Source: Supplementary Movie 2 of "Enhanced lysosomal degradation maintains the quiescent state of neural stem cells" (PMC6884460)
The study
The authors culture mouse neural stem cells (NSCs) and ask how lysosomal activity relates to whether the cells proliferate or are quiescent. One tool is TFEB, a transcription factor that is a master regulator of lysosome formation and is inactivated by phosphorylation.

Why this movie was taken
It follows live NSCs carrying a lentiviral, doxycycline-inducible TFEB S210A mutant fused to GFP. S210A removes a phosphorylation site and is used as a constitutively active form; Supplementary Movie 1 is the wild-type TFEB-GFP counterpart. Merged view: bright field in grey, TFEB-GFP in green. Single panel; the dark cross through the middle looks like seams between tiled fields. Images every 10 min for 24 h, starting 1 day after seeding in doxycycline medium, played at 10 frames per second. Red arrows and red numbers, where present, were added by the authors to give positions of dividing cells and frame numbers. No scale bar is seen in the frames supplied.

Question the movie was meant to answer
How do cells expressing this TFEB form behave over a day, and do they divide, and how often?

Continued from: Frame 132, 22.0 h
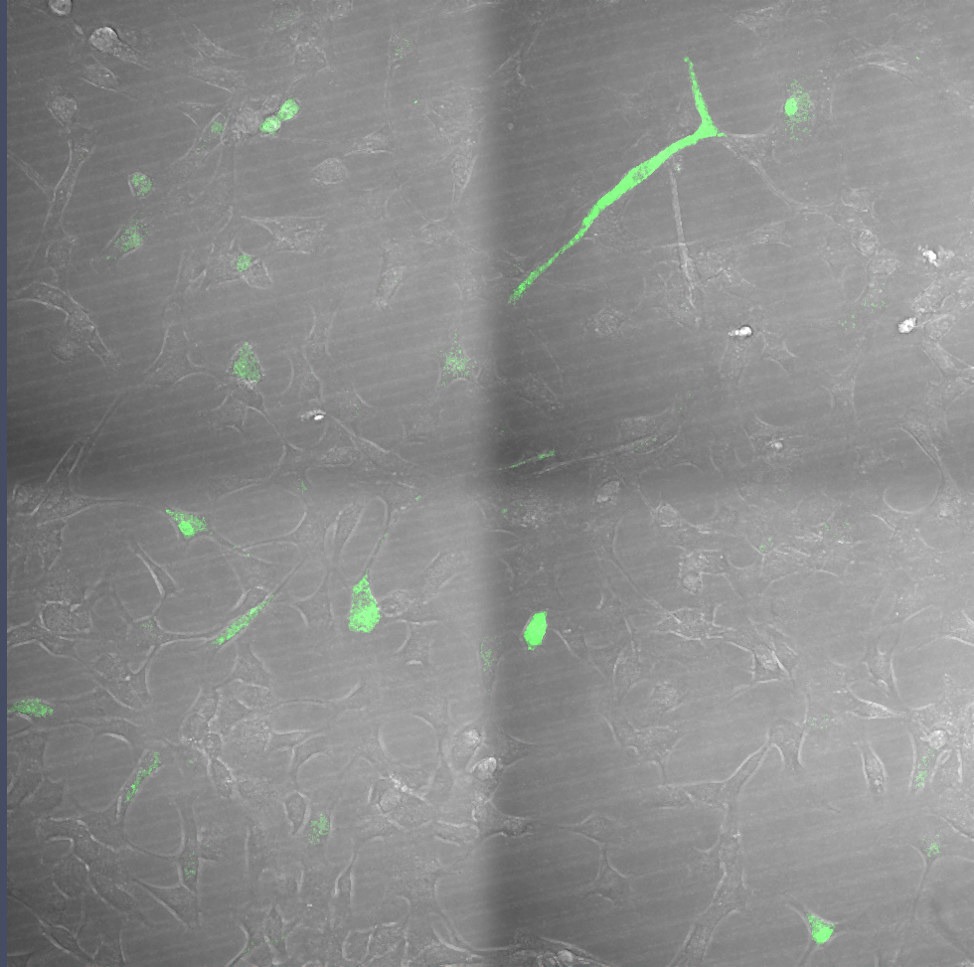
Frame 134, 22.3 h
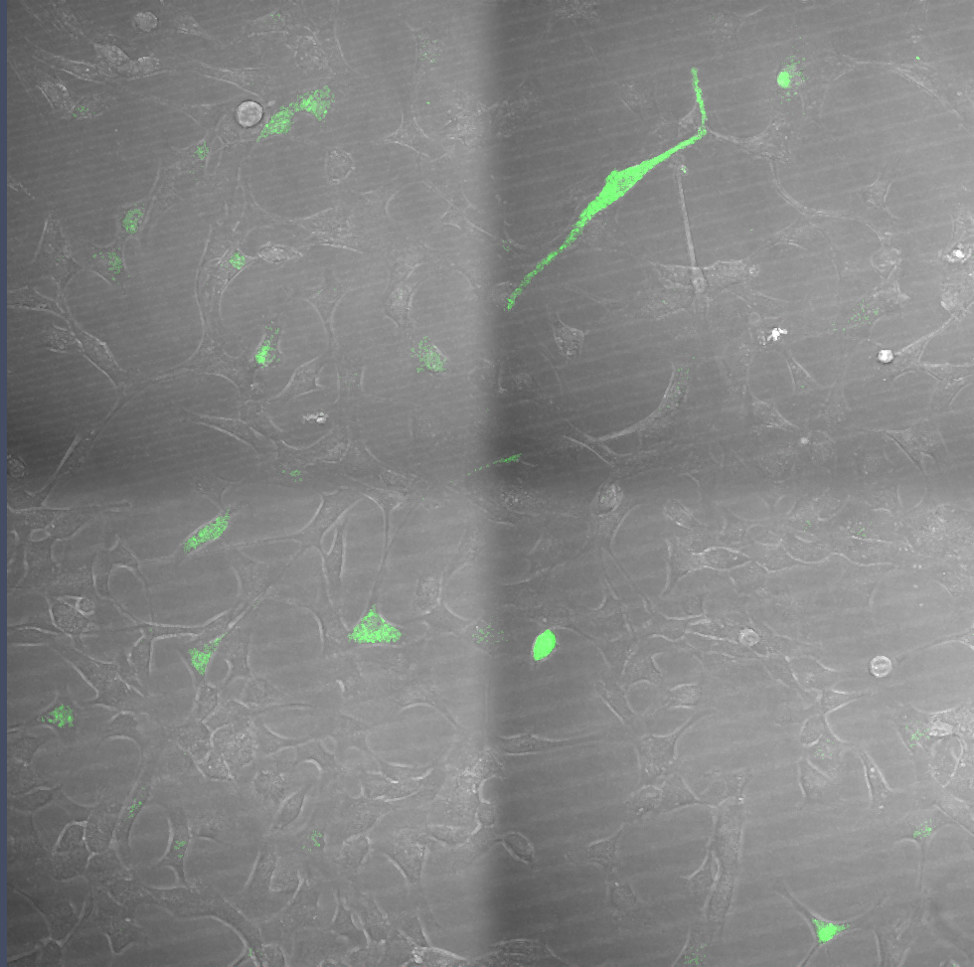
The TFEB S210A-GFP daughters now re-spread, confirming that positive division. Their two round lobes elongate by 22.2 h and become two broader, irregular cells by 22.3 h, still close together and perhaps joined by a thin midbody bridge. Their signal turns dimmer and granular as they flatten, supporting the idea that packing into rounded cells made it look stronger. Re-attachment within about 20 min matches the negative cells, so mitotic exit looks normal here.

GFP-negative cells keep entering mitosis: one beside these daughters is a smooth sphere from 22.2 h, and another, in the lower-right region, is spherical by 22.3 h.

The strongest expressers still do not divide. The seam cell broadens into a triangular front around a rounded zone of weak signal, possibly a nucleus with less TFEB-GFP than the cytoplasm, or a vacuole. The brightest gathers its bulk mid-process, and the central one stays oval. One left-hand cell loses its compact patch while elongating, as another gains one, so localisation or shape fluctuates independently between cells.

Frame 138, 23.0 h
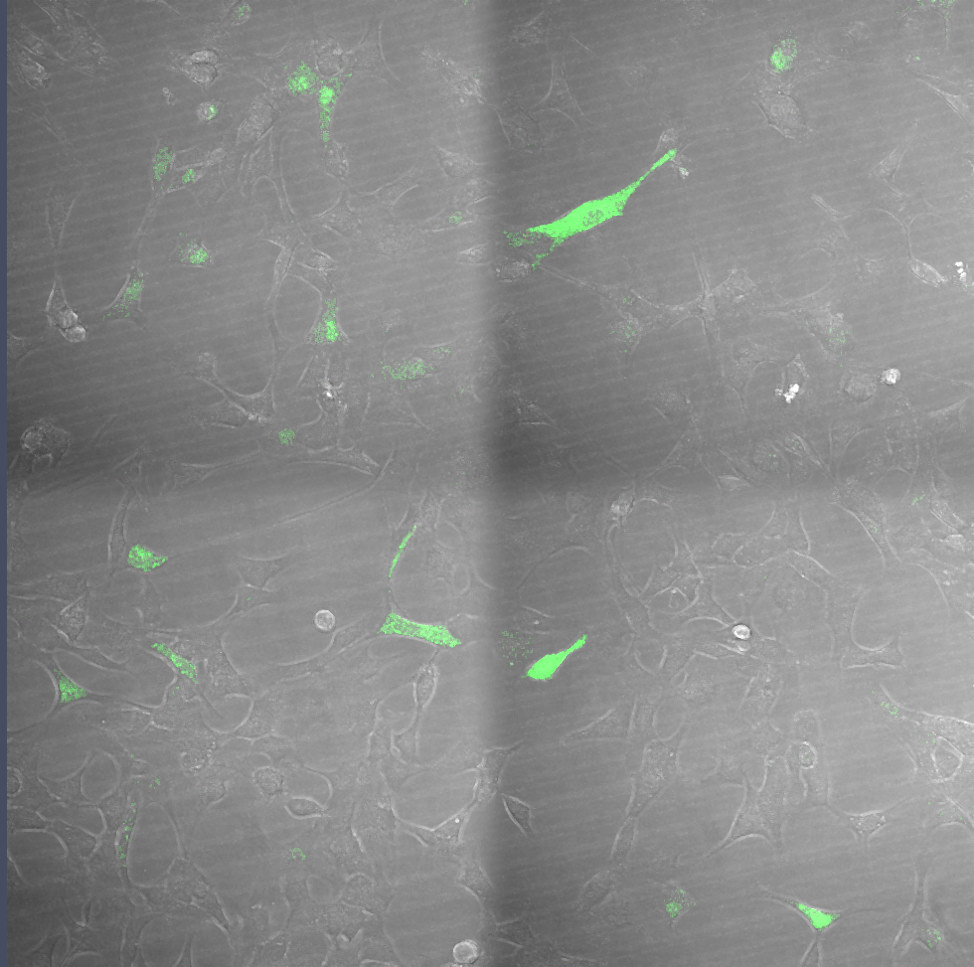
GFP-negative NSCs keep dividing quickly, and the positive daughters settle back into interphase. Both spheres suspected at 22.3 h split into touching lobes by 22.5 h and flatten by 22.7 h. A third, near the left edge, is spherical by 22.7 h and two-lobed at 23.0 h. Another, beside the seam cell, goes from a spindle at 22.8 h to a smooth sphere at 23.0 h, probably entering mitosis.

The TFEB S210A-GFP daughters each gather signal into a compact patch by 22.7 h, and one then extends a process. This fits re-import into newly formed nuclei, although their still-compact shape could contribute.

Strong expressers only migrate. The seam cell's beaded tail remnant slides toward its body along a thin, barely labelled strand, so it was still attached and being retracted rather than shed. The brightest pulls in its far branch and moves its bulk into a broad front. The central oval puts out a process, so its compaction was not mitotic entry.

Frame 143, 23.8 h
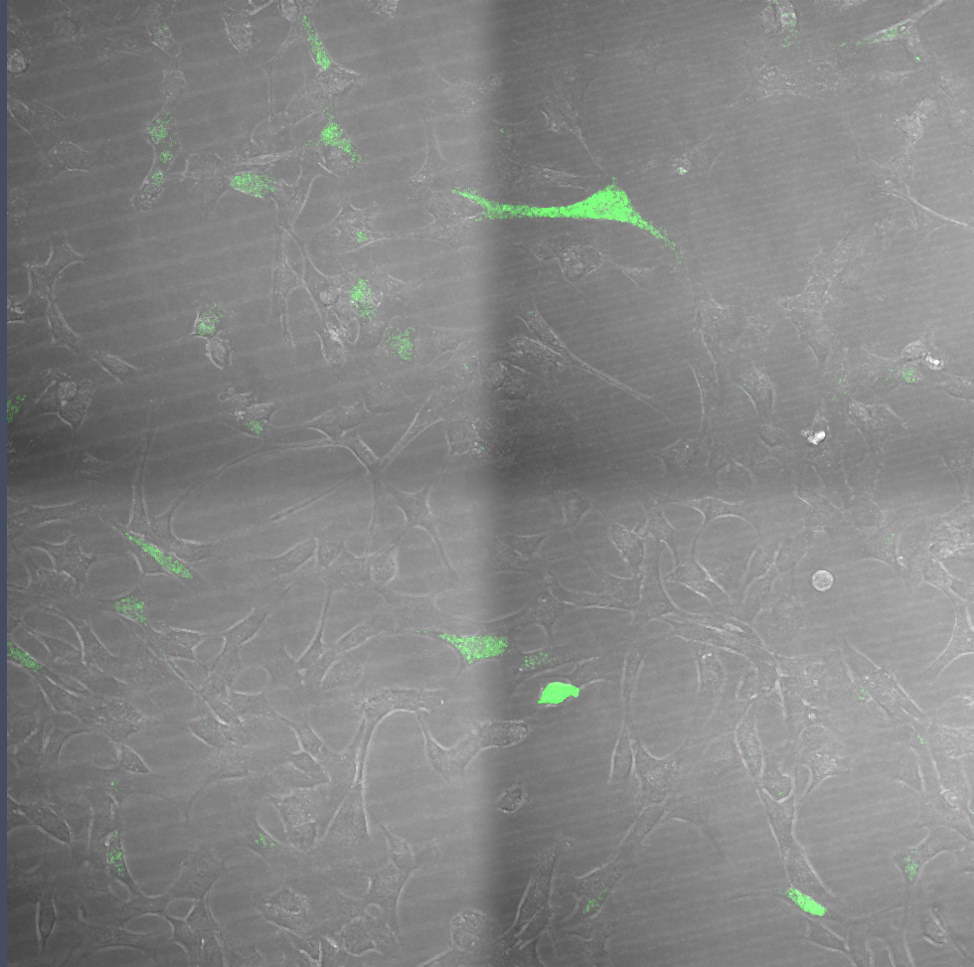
GFP-negative NSCs keep cycling to the end. The sphere beside the seam cell splits into two equal lobes at 23.2 h and flattens by 23.3 h, confirming mitosis. Another, above the horizontal seam, rounds by 23.5 h, becomes lumpy at 23.7 h and spreads by 23.8 h, probably a blebbing cytokinesis, though two daughters are not resolved and stress is possible. A new sphere has appeared by 23.7 h.

The two brighter TFEB S210A-GFP daughters move apart and one elongates, as motile interphase cells do. The seam cell takes its tail remnant back into its body by 23.3 h, then forms a broad front. The brightest expresser builds a triangular body with a long tail, and the central one retracts its process, compacts and re-elongates unsplit.

Over the day, two positive divisions, one weak and one moderate, show that TFEB S210A permits mitosis. Strong expressers were never seen dividing, suggesting dose-dependent slowing, but few were followed throughout; quiescence needs cell-cycle markers and the wild-type comparison.

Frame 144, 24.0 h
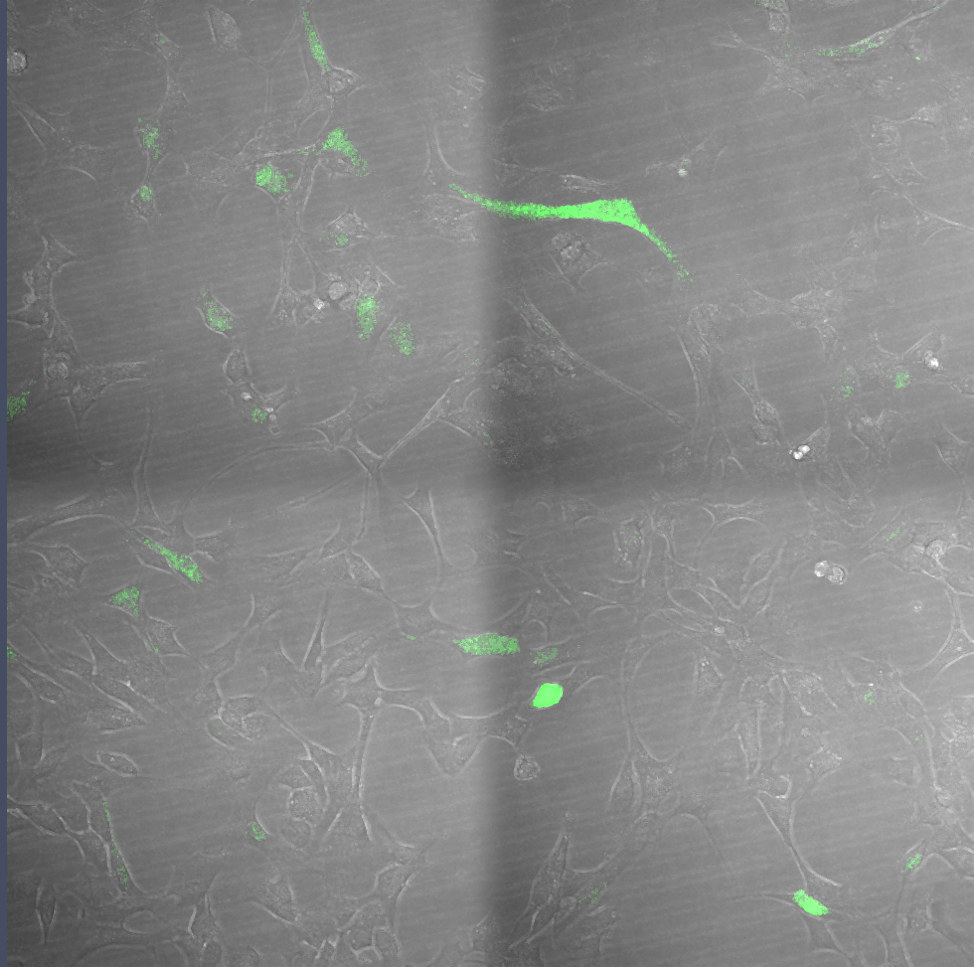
A GFP-negative NSC completes mitosis in the last interval, so proliferation continues to the end. The sphere that appeared by 23.7 h is now two touching lobes, as expected when the actomyosin ring has pinched the cell in two, although the movie stops before the daughters can re-spread.

The strong TFEB S210A-GFP expressers still only reshape. The brightest slims its triangular body and extends its leading process, while the seam cell narrows from a wedge into a blunt spindle and shifts forward. The central one loses its angular corners and becomes a smooth oval. This could be mitotic entry, but it has compacted this way before and re-elongated unsplit, so contraction is more likely; its outcome is unseen.

Near a weakly positive cell on the left, a lumpy cell gives way to several small refractile bodies, possibly apoptotic fragments. Some cells may therefore be dying, so the absence of divisions among strong expressers need not mean quiescence.

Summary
MTORC1 phosphorylation normally holds TFEB in the cytoplasm. S210A removes one retention site, so this form should drive lysosomal genes even in fed cells. Over 24 h the mouse NSCs migrated, met, parted and, in many cases, divided. From the start, TFEB S210A-GFP varied widely between cells, probably because viral delivery and induction were uneven. Expressers crawled throughout by extending a process, moving the body into it and retracting a beaded tail; the brightest ones met at 3.0 h and parted by 3.7 h without fusing. Their signal alternated between compact patches and whole-cell filling, most clearly from 6.0 to 13.4 h. GFP-negative cells repeatedly rounded, split and flattened, clearly from 6.7 h to the end, and the culture looks more crowded at 24.0 h. A weak expresser rounded at 18.1 h, split at 18.5 h and formed two separate daughters by 19.5 h. A moderately bright one rounded at 21.8 h, split at 22.0 h and re-spread by 22.3 h.

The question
The movie answers this largely. TFEB S210A cells stay motile and can divide, but rarely: two divisions in a day among the roughly 14–26 expressers visible at any time, whereas GFP-negative cells divide many times. In the wild-type TFEB movie the authors mark 19 dividing cells among roughly 30–70 visible expressers; here they mark none. That is about one division per three visible expressers for wild type against one per nine here, a crude comparison because cells enter and leave, expression differs and the two counts were made differently. Strong expressers were never seen dividing, which fits slowed cycling or quiescence but proves neither. That requires full lineage tracking, replicate movies and cell-cycle markers.

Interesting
First, TFEB S210A-GFP concentrates and disperses reversibly, out of step between cells (6.0–13.4 h, 21.3–23.0 h). Many wild-type TFEB cells instead show a dark nucleus within bright cytoplasm, which favours nuclear enrichment in the mutant. In other cells the human S211A mutant, presumably equivalent, is still exported from the nucleus (PMC6098152, PMC6041281), so export may regulate this "constitutive" form. Confidence is moderate, because contraction and clumping look similar. A nuclear marker, a volume dye and export inhibition would test it.

Second, division may depend on dose: a weak and a moderate expresser divided, but no strong one did. TFEB activity may slow the cycle above a threshold. Wild-type expressers look at least as bright yet have more marked divisions, so protein load alone is a weaker explanation, if the two displays are comparable; stress or death could still contribute. Confidence is low with so few cells. Doxycycline titration with FUCCI, EdU and a death reporter, alongside GFP-only controls, would help.

Third, strong expressers adopt extreme spindles with long, beaded tails (14.9 h, 17.3–21.3 h). TFEB or lysosomes may alter adhesion turnover, but wild-type TFEB cells also form long thin processes, and bright cytoplasm simply makes them visible. I am confident of the shapes but not that the active form causes them. A membrane label in all cells, with tracking and paxillin imaging, would separate these.

